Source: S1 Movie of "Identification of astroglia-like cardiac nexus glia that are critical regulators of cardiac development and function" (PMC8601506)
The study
The authors study cells expressing the astroglial gene gfap in the zebrafish heart, asking where they come from, what signals they need (including the gene metrn, Meteorin), and whether removing them affects the heartbeat.

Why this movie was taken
It is the wild-type reference for movies of metrn mutant hearts and of hearts with laser-ablated gfap+ cells. According to the methods, larvae were filmed live at 6 days postfertilization, without anesthetic, mounted ventrally in 0.8% low-melting agar with the heart against the glass. Single bright-field panel, grayscale, no fluorescent marker; brightness is transmitted light. For analysis the authors drew a line across the ventricle and plotted intensity over time, taking lower values as blood entering and higher values as blood leaving. Stated capture is 30 frames per second, with recordings of 1 min; the file has many repeated frames (about 349 distinct of 3579), so its true time step is unsure. No clock, scale bar or labels are visible in the frames supplied, so the heart chambers are not marked.

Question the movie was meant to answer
How does the heart of a wild-type larva move over time, in rate and rhythm?

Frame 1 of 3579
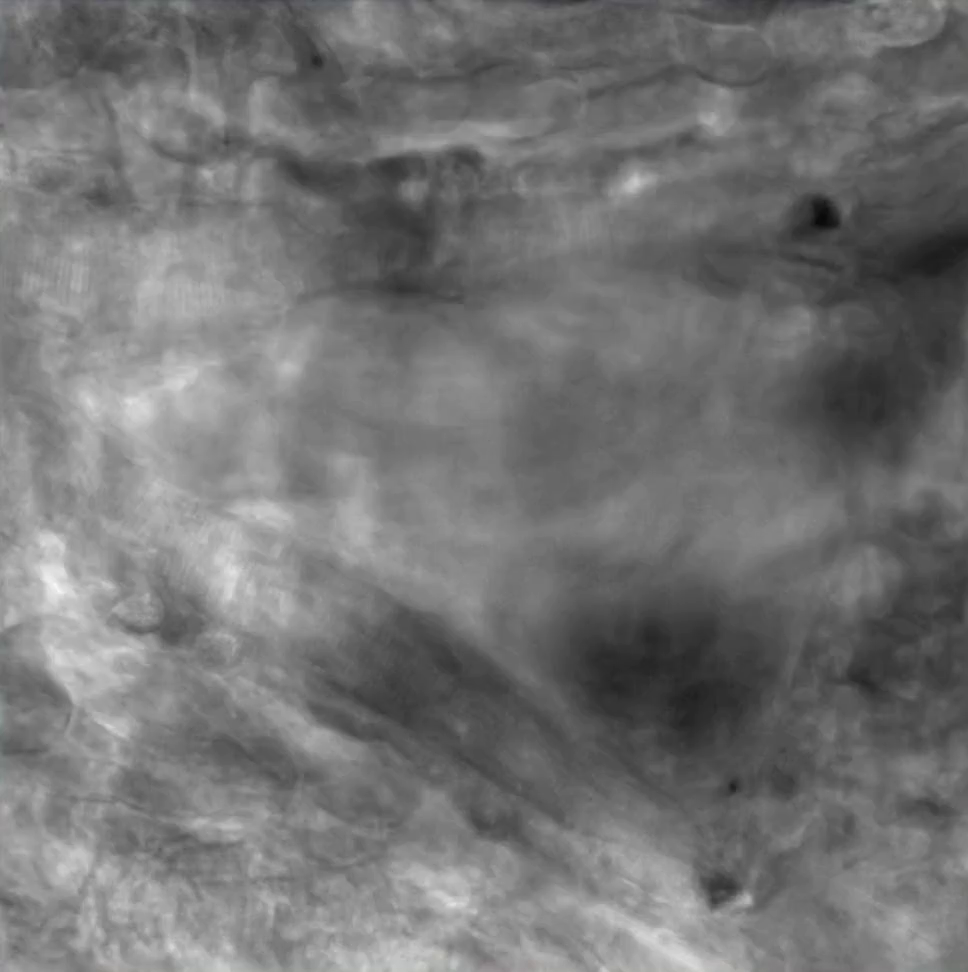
The heart of this 6-day-old zebrafish larva is a two-chambered pump in series: venous blood enters the thin-walled atrium, crosses the atrioventricular canal into the muscular ventricle, and leaves through the elastic bulbus arteriosus. In zebrafish generally, pacemaker cardiomyocytes at the venous inlet start each beat, and the impulse spreads cell to cell, pausing at the canal so the ventricle fills before it contracts. Autonomic nerves, as they mature, adjust that intrinsic rate. The study asks whether gfap-expressing, astroglia-like cells in the heart also influence rate and rhythm; this unperturbed larva supplies the baseline, without anesthetic that could itself slow the heart.

Contrast here comes from transmitted light, which red cells absorb through haemoglobin and tissue edges scatter. A smooth, pale region probably containing the heart lies between sharper, fibrous body-wall tissue, some of it finely striated like skeletal muscle. Two diffuse dark areas border it, probably blood pooled in the heart or its inflow, although out-of-focus pigment could look similar; the small, compact black spots are more likely melanophores. One frame cannot separate filling from contraction, so the phase remains open; dark areas that fade and return rhythmically would identify them as blood.

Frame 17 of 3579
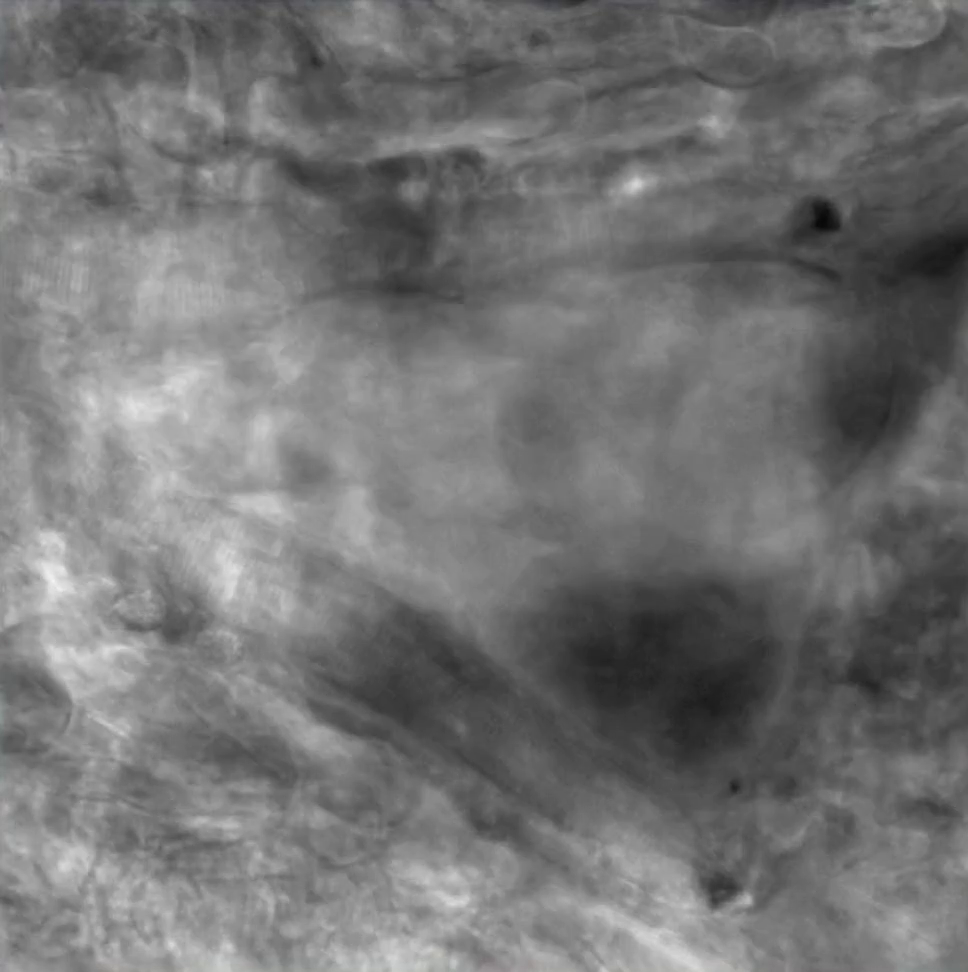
The heart has moved to a different part of its beat, and blood has probably shifted within it while the surrounding body wall held still. The larger dark area broadens and deepens toward the middle of the pale region and gains a sharper margin, as expected if a chamber is filling with haemoglobin-rich blood. The smaller one pulls into a narrower, tapering shape, and the edge of the pale region becomes a crisp arc beside the fixed fibrous tissue. Because the striated tissue and compact melanophores barely move, cardiac motion explains this better than a shift of the whole larva. That favours blood over static pigment, although a heart wall moving through focus could also darken an area.

Which chamber is filling remains unclear, so this is not yet evidence of systole or diastole. The heart then looks nearly unchanged at the end of the interval, but repeated frames could mimic a pause. No full cycle has returned, so rate and rhythm are still unknown.

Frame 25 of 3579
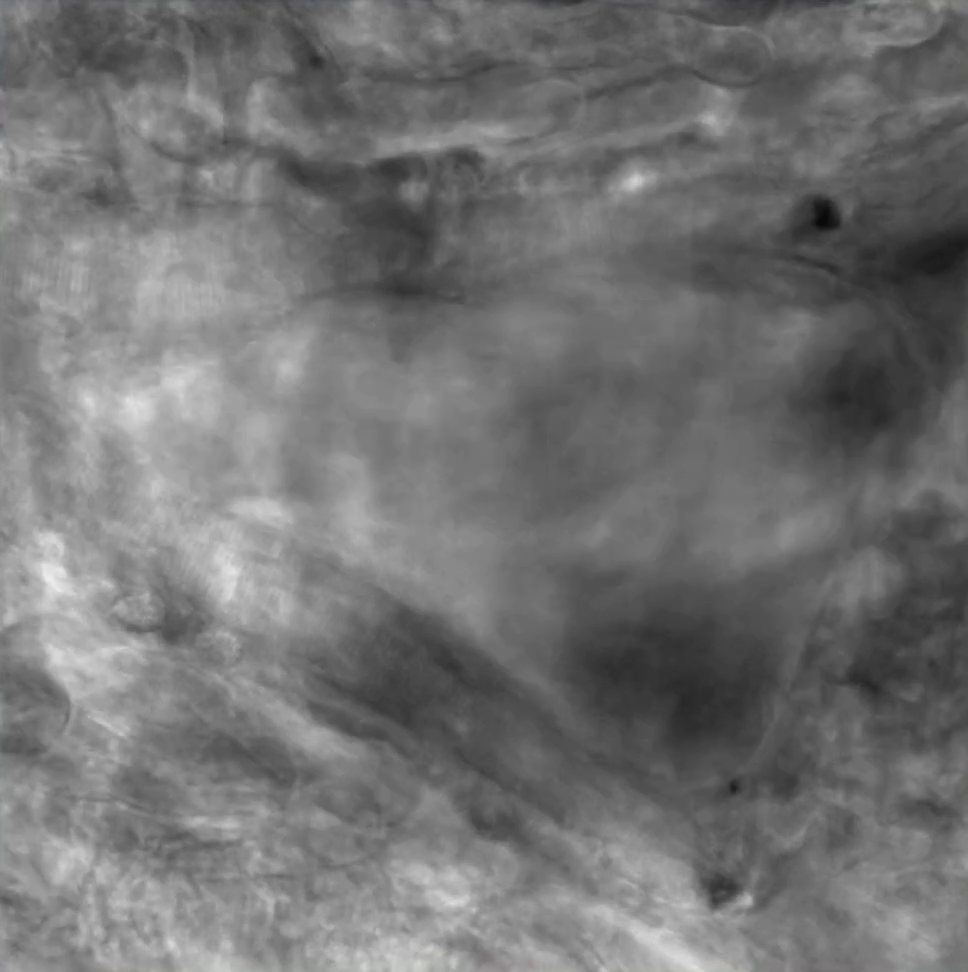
The heart has moved into another phase, and blood is probably passing from one compartment to another. The larger dark area pales and loses its sharp inner margin, while the middle of the pale region darkens diffusely. This opposite change is what a chamber emptying as its neighbour fills would produce. If the pale region is the ventricle and the larger pool is atrial, this is atrial contraction loading a relaxed ventricle, but no valve or directed stream of cells is visible to confirm it.

The smaller dark area rounds out again and the crisp arc softens, so the earlier deformation is partly reversing while skeletal muscle and pigment cells stay put. Reversible darkening further weakens the static-pigment explanation, although myocardium moving through focus may contribute. Most of the change comes early in the interval, and the later stillness may reflect repeated frames. One partial reversal shows cyclic motion but cannot yet give rate or rhythm.

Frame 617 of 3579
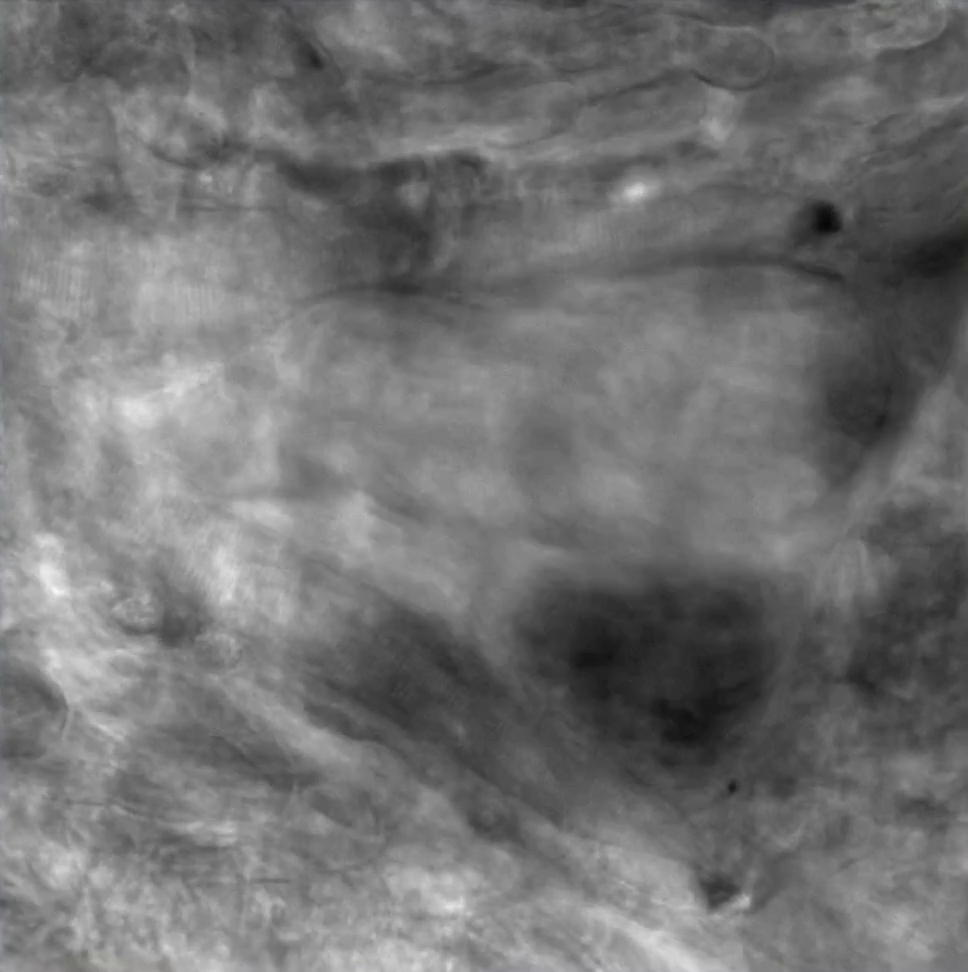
The heart is still cycling between the same two states, and it completes full returns throughout this interval. The larger pool is dense and sharply bounded, then pales and blurs as the central region darkens, and then refills as that region clears. This reciprocal exchange strengthens the case for blood moving between compartments, probably atrium and ventricle in alternation. A pale rim around the full pool looks like its thin wall, and the darker patches inside are probably unevenly packed red cells. The smaller dark area changes in step, tapering when the pool is full and rounding and darkening as the central region darkens.

The larva is not anesthetized, and about six times its body wall shifts and its melanophores blur, usually for one distinct image, before everything returns to place. These are probably jaw or other skeletal-muscle movements, although a focus change may contribute. The exchange resumes after each, with no progressive dilation or arrest. Chamber identity is still unresolved. The pool's alternation keeps one steady period, but with only about six distinct images per second, if the file lasts the stated minute, a heart beating about 2.7 or about 3.2 times per second would give the same sequence.

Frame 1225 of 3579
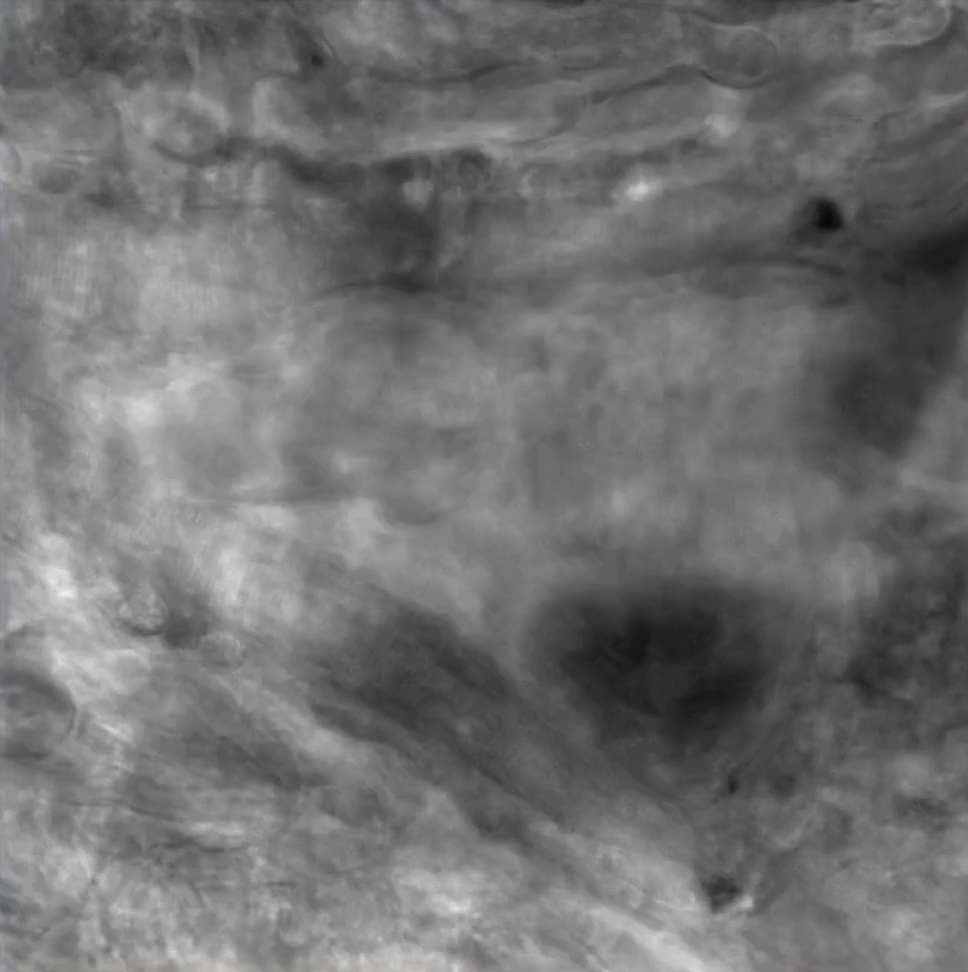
The heart keeps pumping between the same two states while the larva goes on moving. About seven times in this interval, the last just before its end, the body wall shifts and blurs along with the heart and the melanophores lose their sharp outlines. Everything returns to place each time, so these are probably jaw, ventilatory or other skeletal-muscle movements, although focus changes may contribute. In zebrafish larvae of this age breathing movements are infrequent and irregular (PMC9923008), which would suit the uneven spacing. The pool fills and empties again after each one, so the movements do not stop the heart, but an intensity trace across it would carry them as false deflections.

When the pool pales, the central compartment shows a curved, thick-looking border toward it and coarse internal texture, probably ventricular myocardium with trabeculae as the ventricle fills. That favours an atrial pool, without proving it. The pool refills to nearly its earlier size, with no lasting dilation. The smaller dark area is broad but pale beside the full pool, so its darkness still goes with the ventricle's even though its outline varies between moments of filling. Sampling still leaves two possible rates, about 2.7 or 3.2 beats per second, but the alternation keeps its steady period.

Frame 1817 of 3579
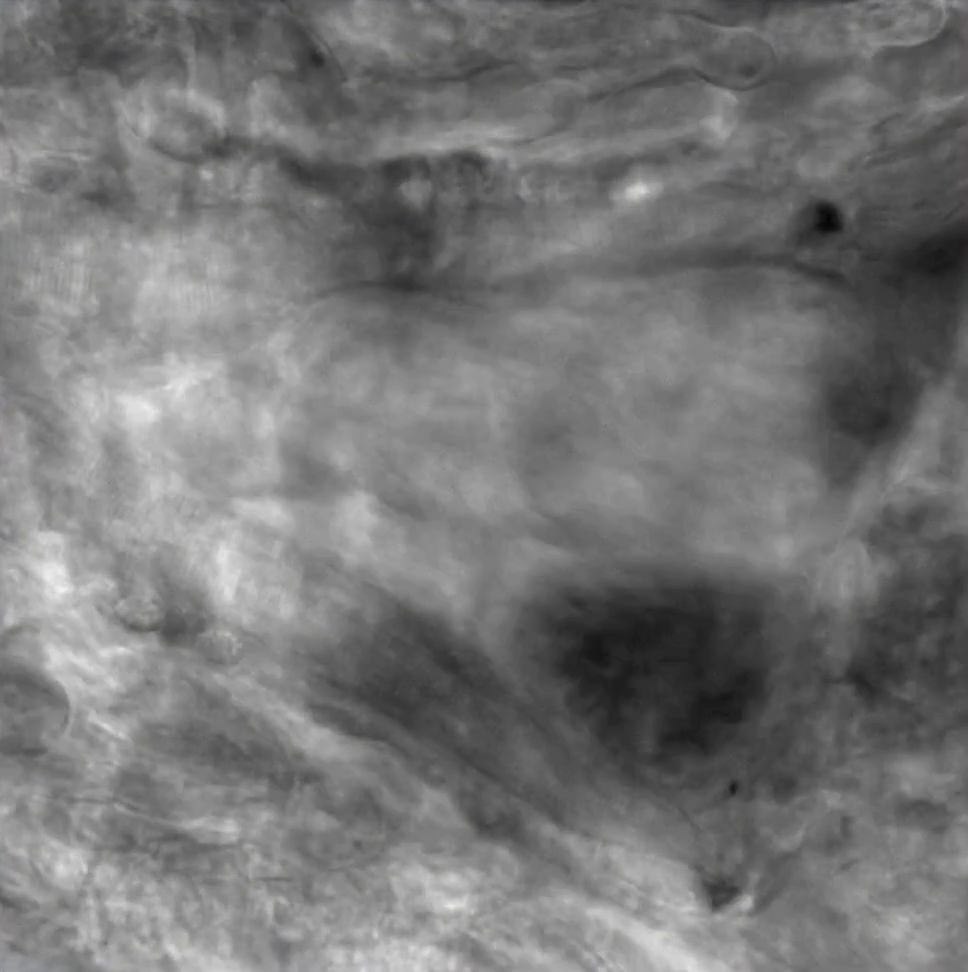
The heart is in the same working state as before: the larger pool still fills, pales and refills as the central compartment changes in the opposite sense. Its full size and shape match earlier cycles. The body wall and melanophores shift and blur strongly about three more times, after a longer quiet spell than before, and return each time, so the larva's movements leave no lasting effect on the heart. The pool keeps a diffuse darkness even at its palest, so the chamber probably retains some blood after contracting, although blood above or below the focal plane would look similar.

The smaller dark area tapers at both of the last fillings and broadens as the pool pales, and through the interval it darkens when the central compartment does. That fits venous blood held outside the heart while the probable ventricle is full, or tissue pushed by it.

The distinct images give only about two per beat, so the unequal paling seen here is expected from sampling the beat at different phases. The changes still fit one regular cycle at the earlier period, with no sign of a pause.

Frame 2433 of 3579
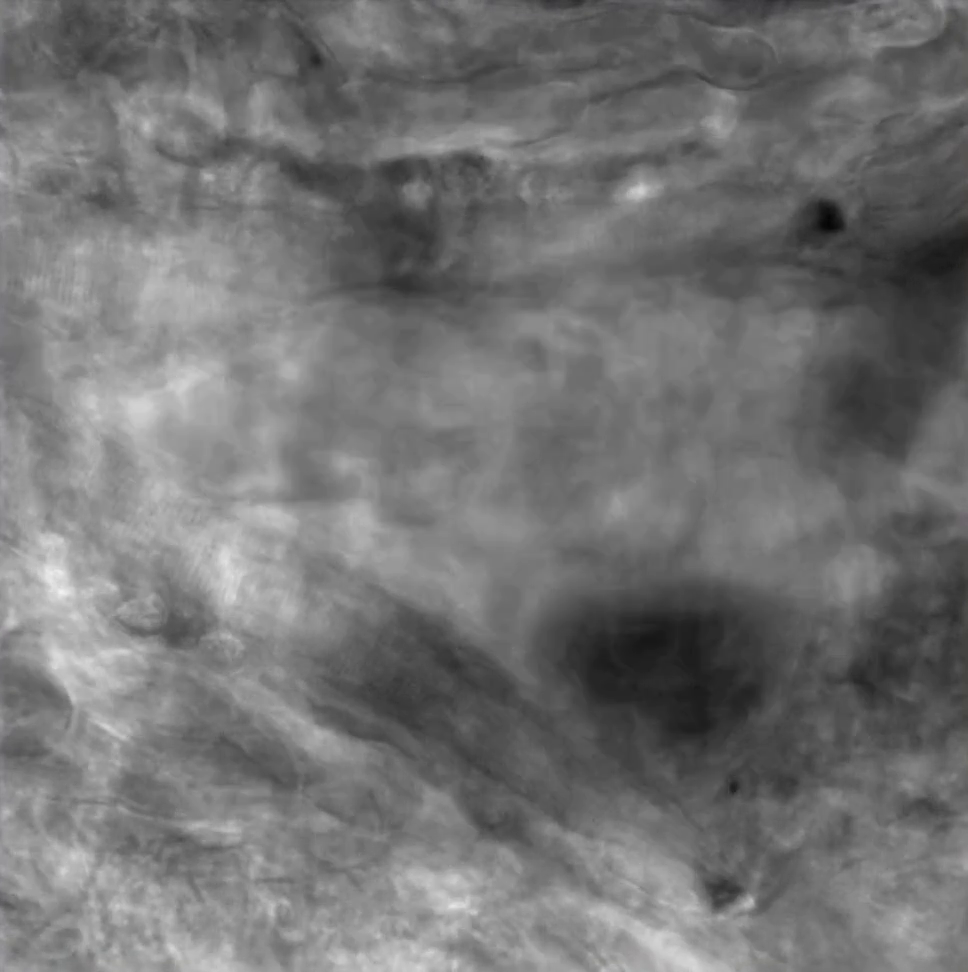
The heart is still pumping in the same way, and the exchange between its chambers now looks partly mechanical. As the large pool pales, the central compartment darkens and swells. Its layered, curved border bulges into the space the pool had filled, leaving only a faint wedge between pale converging lines, probably chamber wall or pericardium. When the pool refills, that border is gone and the center is pale again. This fits a ventricle filling as the atrium empties, then shrinking in systole as the atrium refills. In fish generally, ventricular ejection within the pericardium can help draw venous blood into the atrium, but pressure cannot be seen here.

The larva is more restless than in the last interval: its body wall jerks and its melanophores blur about seven times, roughly every second or so if the file lasts a minute, before a quieter end. The heart keeps its cycle through this run, with no skipped filling evident, so these movements do not visibly disturb the rhythm. The final pool is slightly smaller and more domed than at the previous full state, probably a different moment of filling. The smaller dark area is broad and faint beside it, and it darkens whenever the ventricle does.

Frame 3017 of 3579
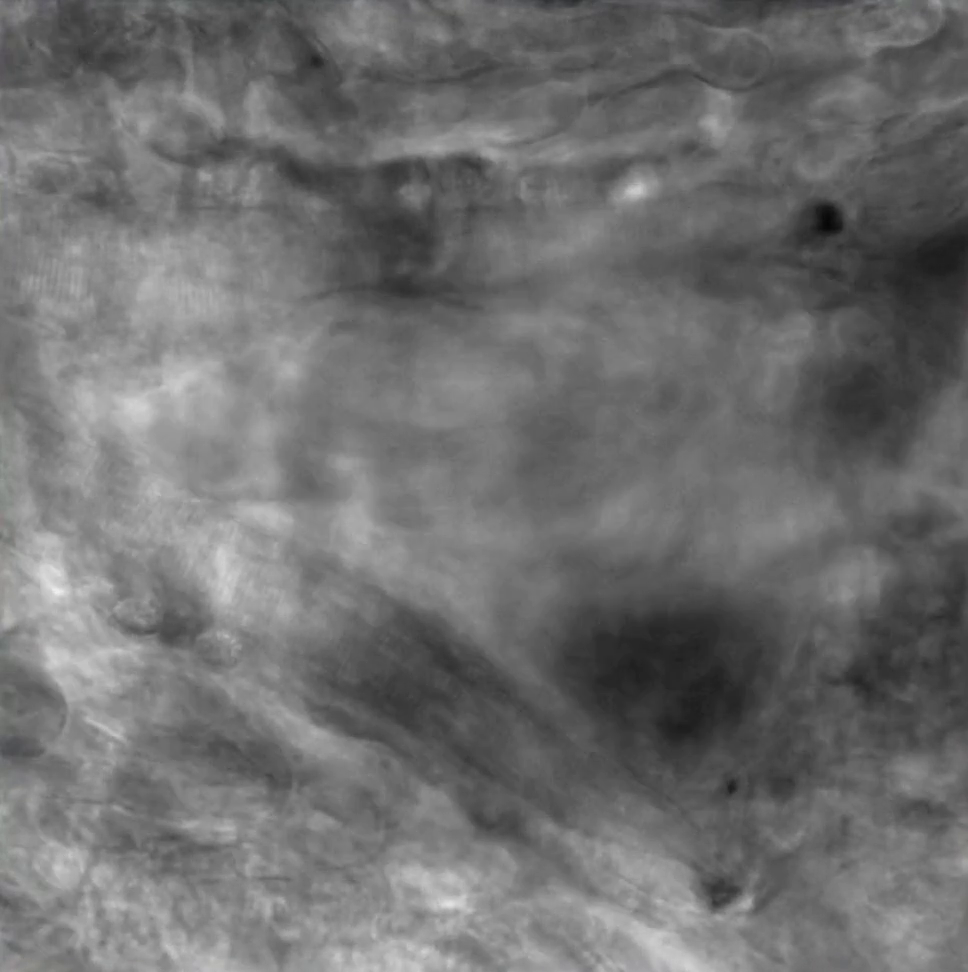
The heart is still exchanging blood between the same two compartments, with no sign of dilation or failing output. In the last beats the probable atrium paled to a wedge as the textured ventricle bulged toward it with its layered border, then refilled to a dense pool. It next half-paled while the ventricle darkened only softly, and is now refilling. The half-paled state probably catches the transfer midway, although motion blur could mimic it. Because the cycle is sampled at uneven phases, this does not show a weak or irregular beat: full and half-emptied states alike fall at their expected places in one steady cycle.

The smaller dark area deepens as the pool pales and the ventricle swells. In zebrafish the bulbus arteriosus fills during ventricular ejection, so this opposite timing argues against bulbus and for venous blood, or tissue displaced by the ventricle. The body wall shifts and blurs about four times and returns, less often than in the previous interval. The heart's cycling continues after each movement.

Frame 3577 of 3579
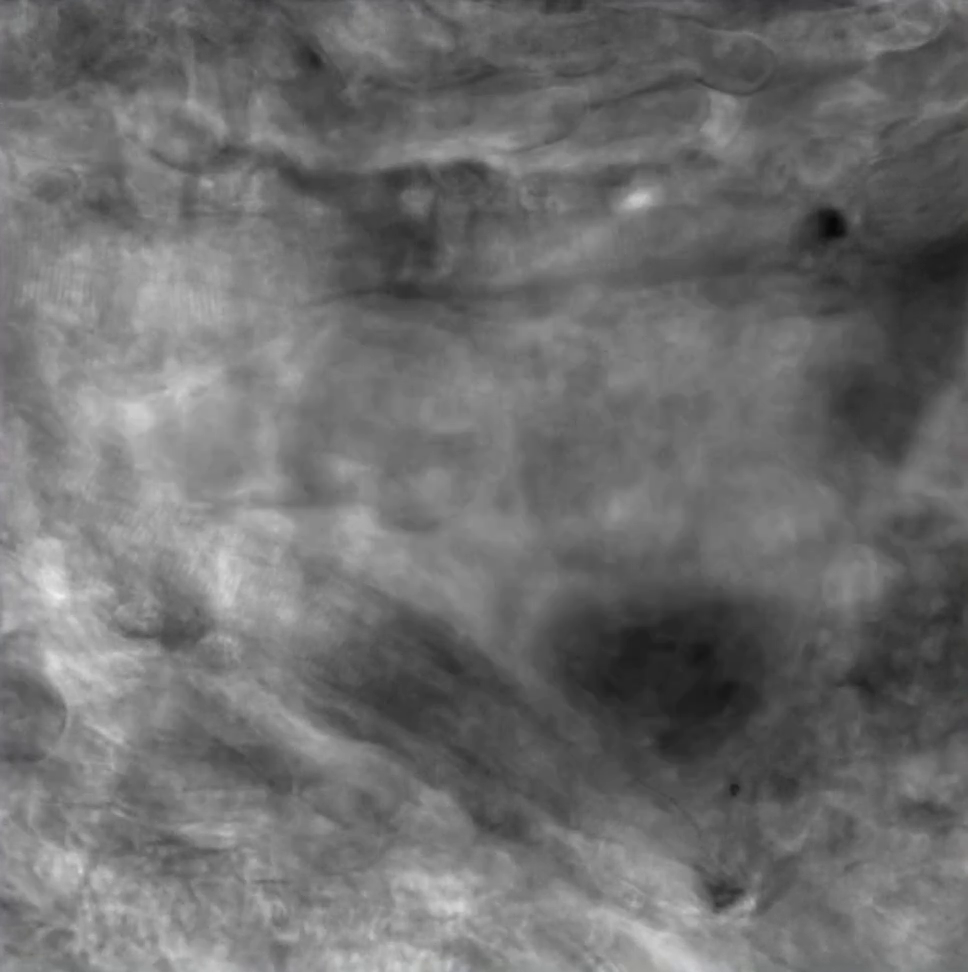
The heart reaches the end of the recording still pumping between the same two states. The probable atrium again empties to a faint wedge as the ventricle expands toward it, then refills with patchy, probably packed red cells. The expanded ventricle now shows a dark, mottled core inside a paler, layered border, and the core disappears when the atrium refills. Blood spreading among trabeculae inside a myocardial wall, then being ejected, would explain this, which strengthens the chamber assignment, although a focus shift could add to it.

The smaller dark area again deepens as the ventricle fills and is paler in the final atrial filling, supporting venous blood or displaced tissue over the bulbus. About three more body movements come and go without stopping the heart. The long-looking ventricular filling contains a repeated image, so it is no evidence of a pause. Atrial filling matches the earliest cycles in darkness and extent, so this wild-type larva shows sustained alternating contraction without visible dilation.

Across the recording the beats fall on one slowly drifting cycle, about 2.6 or about 3.2 per second if the file lasts a minute. There is no abrupt phase step as large as a fifth of a beat and no sign of a dropped beat. Smaller beat-to-beat differences, and the choice between the two rates, need the original recording.

